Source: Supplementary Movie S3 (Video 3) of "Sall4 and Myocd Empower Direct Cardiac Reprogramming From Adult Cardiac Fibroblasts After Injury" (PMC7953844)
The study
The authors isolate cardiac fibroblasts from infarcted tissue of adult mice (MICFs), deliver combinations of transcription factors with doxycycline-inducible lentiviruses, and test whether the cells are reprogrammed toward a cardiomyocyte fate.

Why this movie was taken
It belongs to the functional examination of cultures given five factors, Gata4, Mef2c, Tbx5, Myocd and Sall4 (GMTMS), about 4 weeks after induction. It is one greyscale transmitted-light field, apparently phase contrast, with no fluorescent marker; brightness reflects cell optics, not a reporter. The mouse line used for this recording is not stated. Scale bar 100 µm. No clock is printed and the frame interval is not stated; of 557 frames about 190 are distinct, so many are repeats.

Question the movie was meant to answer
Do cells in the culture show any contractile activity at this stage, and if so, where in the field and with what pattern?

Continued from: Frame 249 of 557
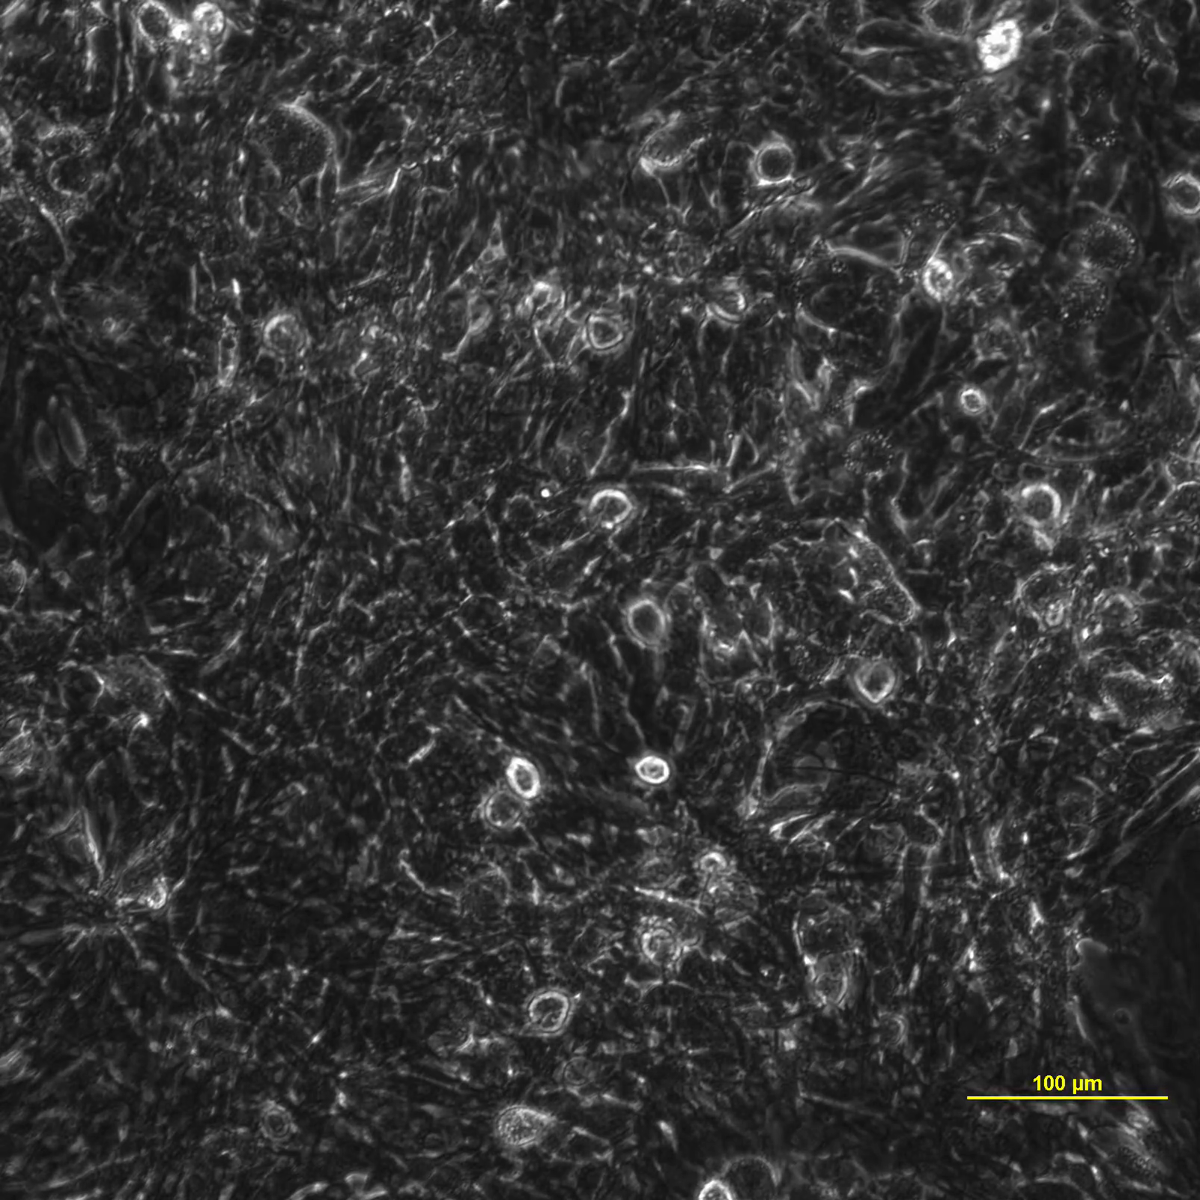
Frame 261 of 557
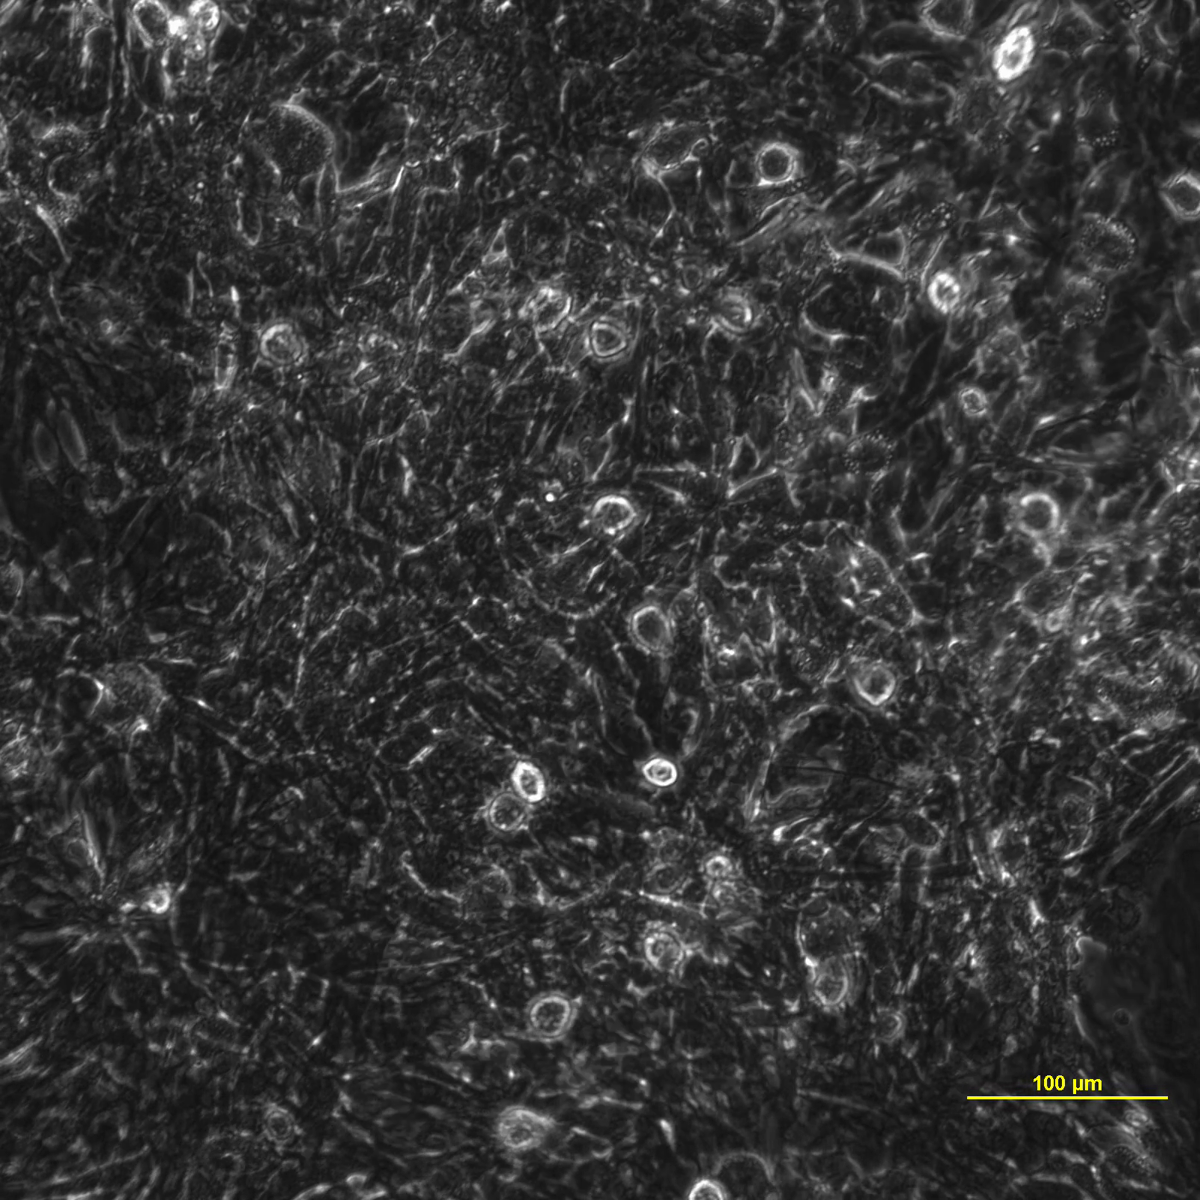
The fourth contraction deepens until both sides of the sheet are shortened together, then the lower-left side lets go first, as in the third. In the first step, upper-right cells travel another 5-7 µm, mostly down or leftward. The bright lower-centre pair slips 2-3 µm left and the cells below it 4-7 µm left and up. The fan's base slides about 5 µm right toward them. Convergence forms a band from the lower-left centre to the upper right. One picture later the lower-centre cells spring 5-9 µm right. The upper-right cells move about 5-7 µm the same way but mostly stay drawn in, so they are probably freed from a leftward tug while their own source still pulls. A cell in the upper left returns about 5 µm downward as its own region relaxes, whereas the rounded cell at the upper edge of the contracting patch barely moves, which argues against drift.

Release order therefore looks more reproducible than onset order. The lower-left side could relax sooner through faster calcium reuptake or a different load. Coupling by current or by stretch remains unresolved.

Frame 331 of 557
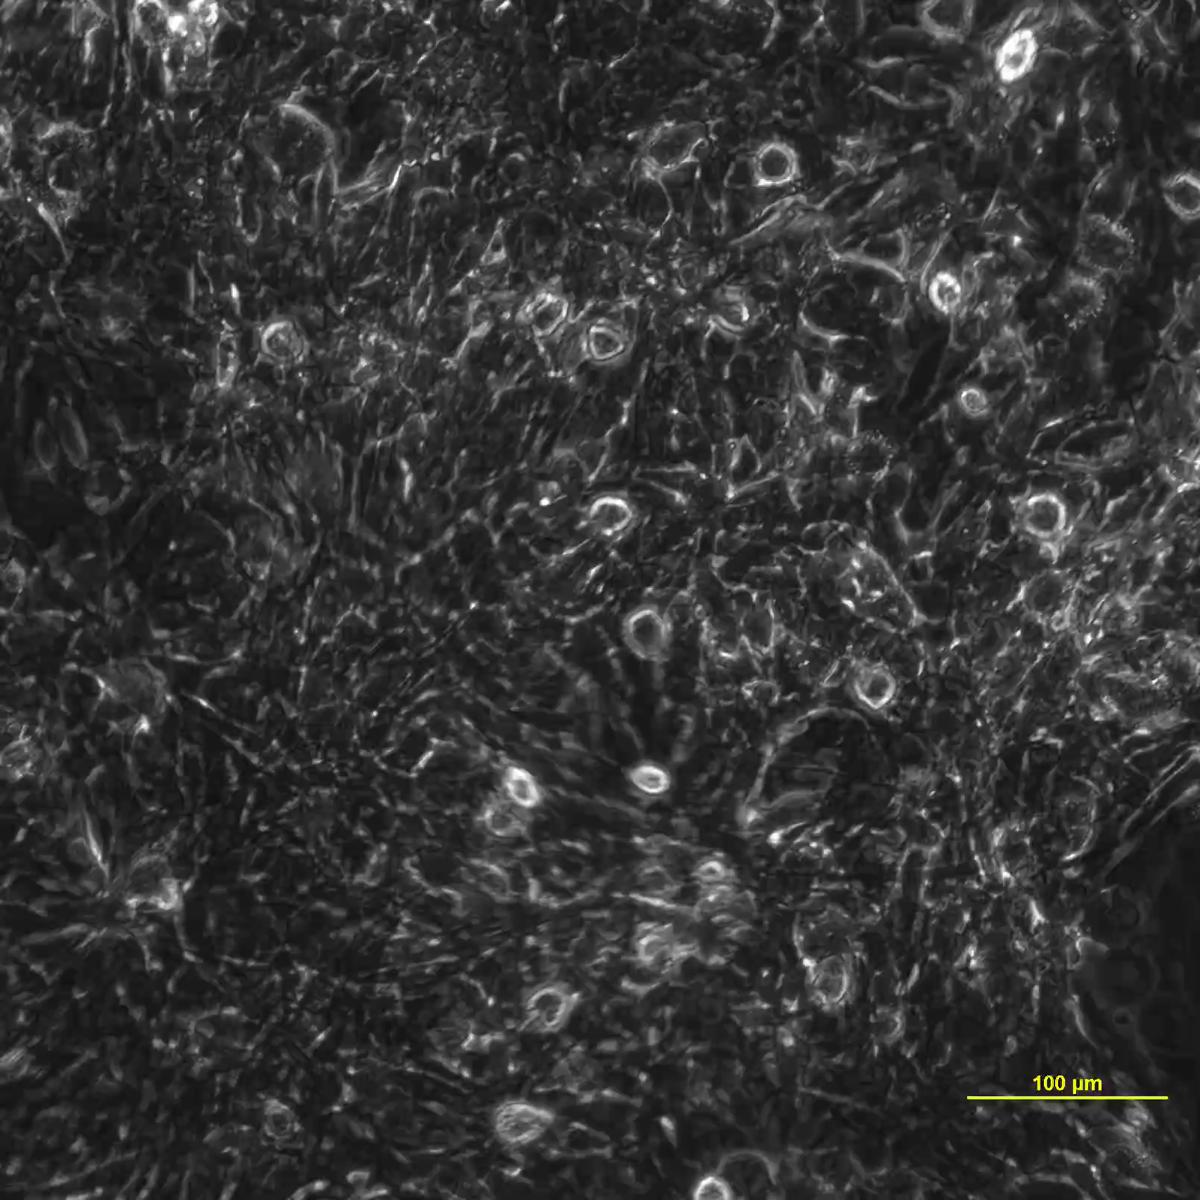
The upper-right tissue now contracts before the lower-left, reversing the order of the early cycles, but the upper left again moves before both. The fourth beat releases, with upper-right cells springing about 4 µm upward. After a short pause, upper-left tissue moves about 3 µm up and then closes on a focus there, about 60 frames after its last onset. The top upper-right cell next slides about 6 µm toward the middle. Cells in the centre are then drawn up about 5 µm while upper-right cells drop 7-9 µm over two pictures, and the lower-centre cells swing 3-4 µm right, probably tugged.

Only afterward do the lower-centre cells jump about 6-7 µm left and down. The fan's base slides about 5 µm toward them, so the tissue between them is shortening actively. By then the upper-right cells have moved partly back.

The contraction thus seems to travel from upper left, across the top and centre, to upper right and lastly to the lower left. A spreading activation whose route has shifted fits this better than two free-running pacemakers, although stretch could pass it on as well as current.

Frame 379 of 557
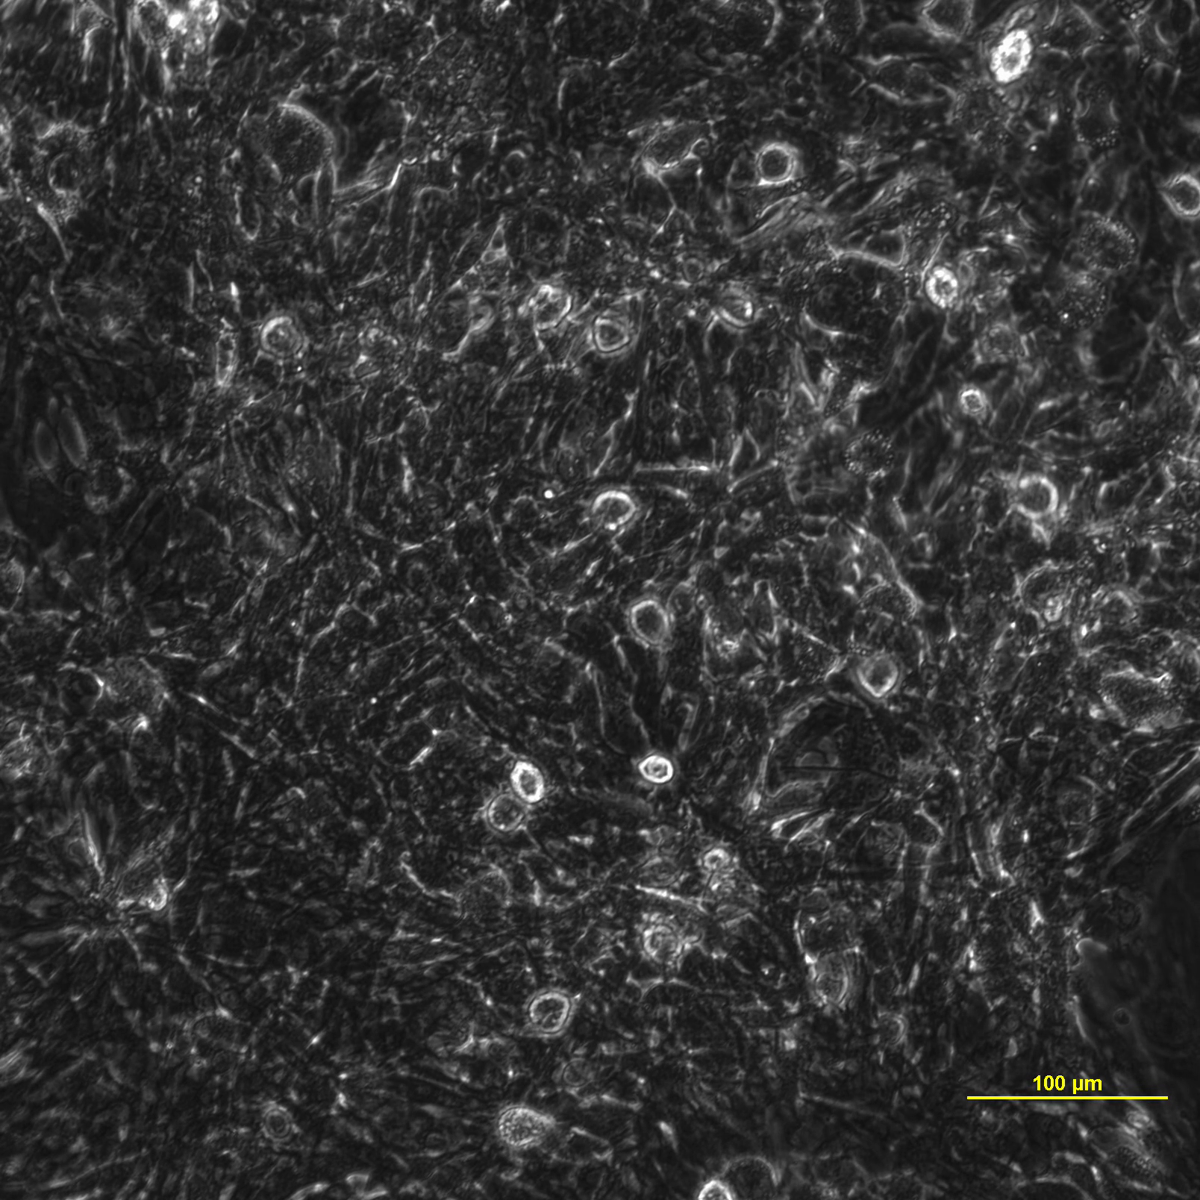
The fifth beat ends, and a sixth begins in the upper left and reaches the upper right while the lower-left tissue rests. The upper-right tissue releases first this time: its topmost rounded cell springs about 6 µm up and outward while the lower-centre cells are still displaced. The lower-centre cells follow with a smaller return of about 3-5 µm as the fibres around them sharpen and the fan lengthens. My earlier remark that release order was the more reproducible feature no longer holds, since it has reversed along with onset order.

Tissue in the upper left then moves about 4 µm up. One picture later the top upper-right cell jumps about 6 µm toward the middle, and it drops a further 6 µm over the next two pictures, while the cell on the opposite side of that patch rises about 4-5 µm toward it. The step size and convergence make this an active contraction, not settling. The lower-centre cells shift by no more than 1-2 µm. The sequence upper left, top, upper right repeats the fifth beat, which supports one activation spreading along a path.

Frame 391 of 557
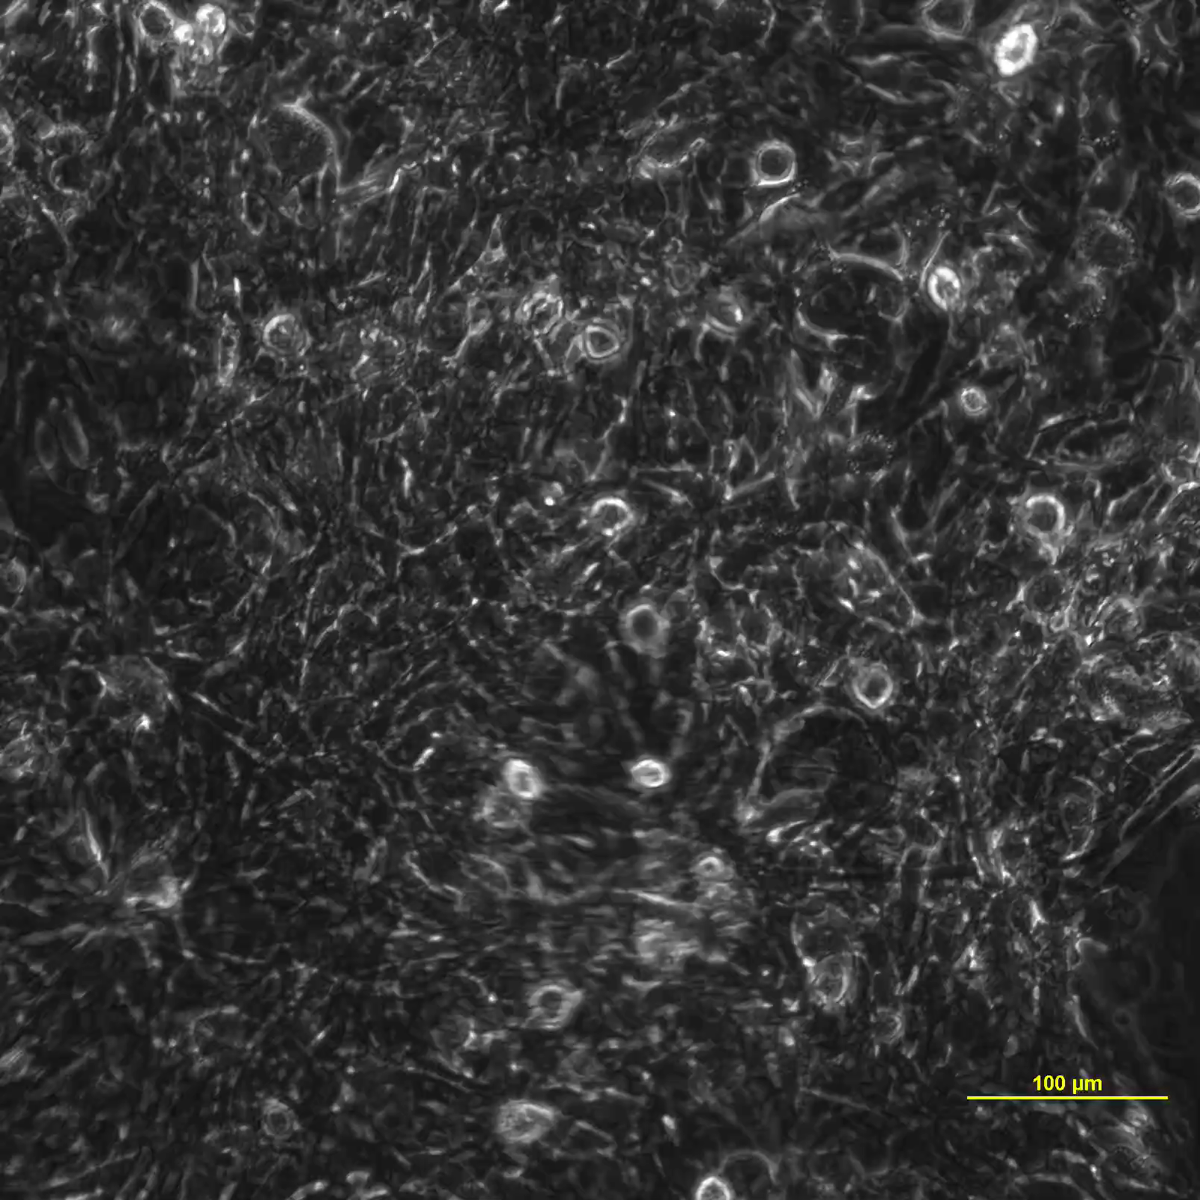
The upper-right pull now sweeps downward and begins to release as the lower-left tissue starts its sixth contraction. In the first step nearly all the upper-right cells move down together: a rounded cell on its lower right side drops about 11 µm, another below it about 5 µm, and the upper ones about 1-4 µm, so those are still being drawn in. The lower-centre cells are tugged 2-4 µm right. At the same time the upper-left tissue, quiet for about 40 frames, moves up again by 2-4 µm.

One picture later the upper-left tissue closes on its own focus. The lower-centre cells jump 5-7 µm left, cells below them shift upward, the fibres between smear, and the fan's base slides about 4 µm toward them. The topmost upper-right cells rise about 4 µm, so release there has begun.

The lower-left contraction therefore starts one picture after it was stretched to the right and also one picture after the upper left stirred. Either could be its trigger, by stretch or by conduction, so two free-running pacemakers are not needed.

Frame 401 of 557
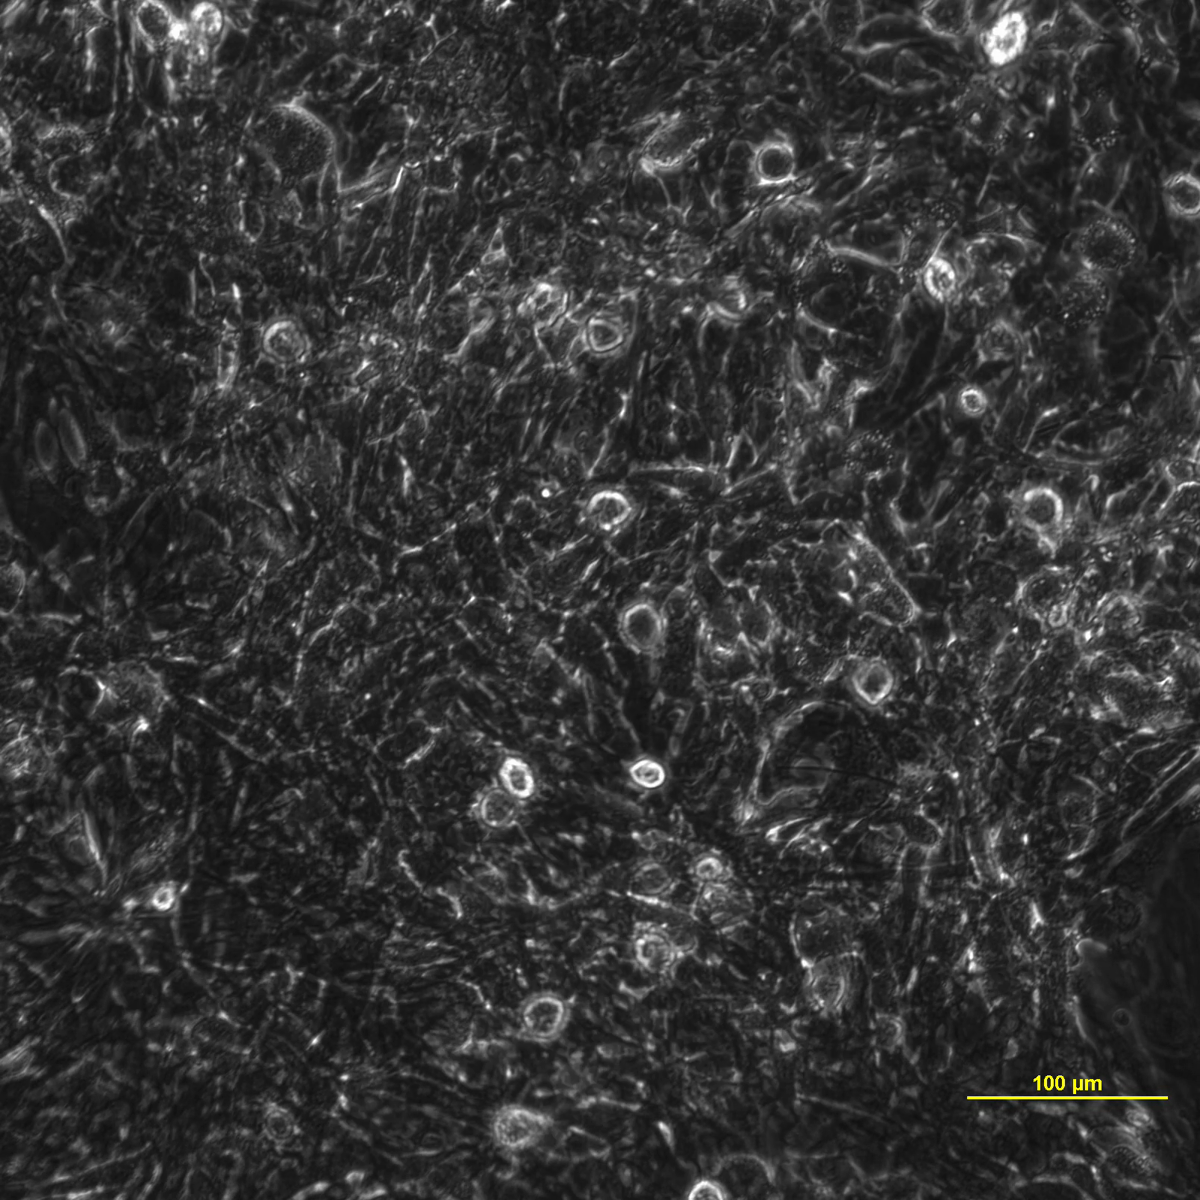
The lower-left source seems to have passed its fast phase and holds at least some tension, while the upper-right tissue lets go. Everything changes in one step. The two bright lower-centre cells move only 1-3 µm further left and the smeared fibres below them sharpen, as expected once motion slows. The body at the left-hand fan's base looks compact and round and stays displaced toward the lower-centre cells, so the pull still reaches it. A cell below moves about 7 µm down and left, however, which may be early local relaxation.

In the upper right, several cells rise 3-7 µm and the fibres among them sharpen, but one rounded cell near the patch's upper edge and the small rounded cell stay put. The topmost cell ends about 4-5 µm up and left of its resting place, so simple recoil does not explain everything; rebound or a tug from the upper left probably contributes. I see no clear new upper-right contraction. The upper-left pulse just before may not have spread there because that tissue had only just contracted.

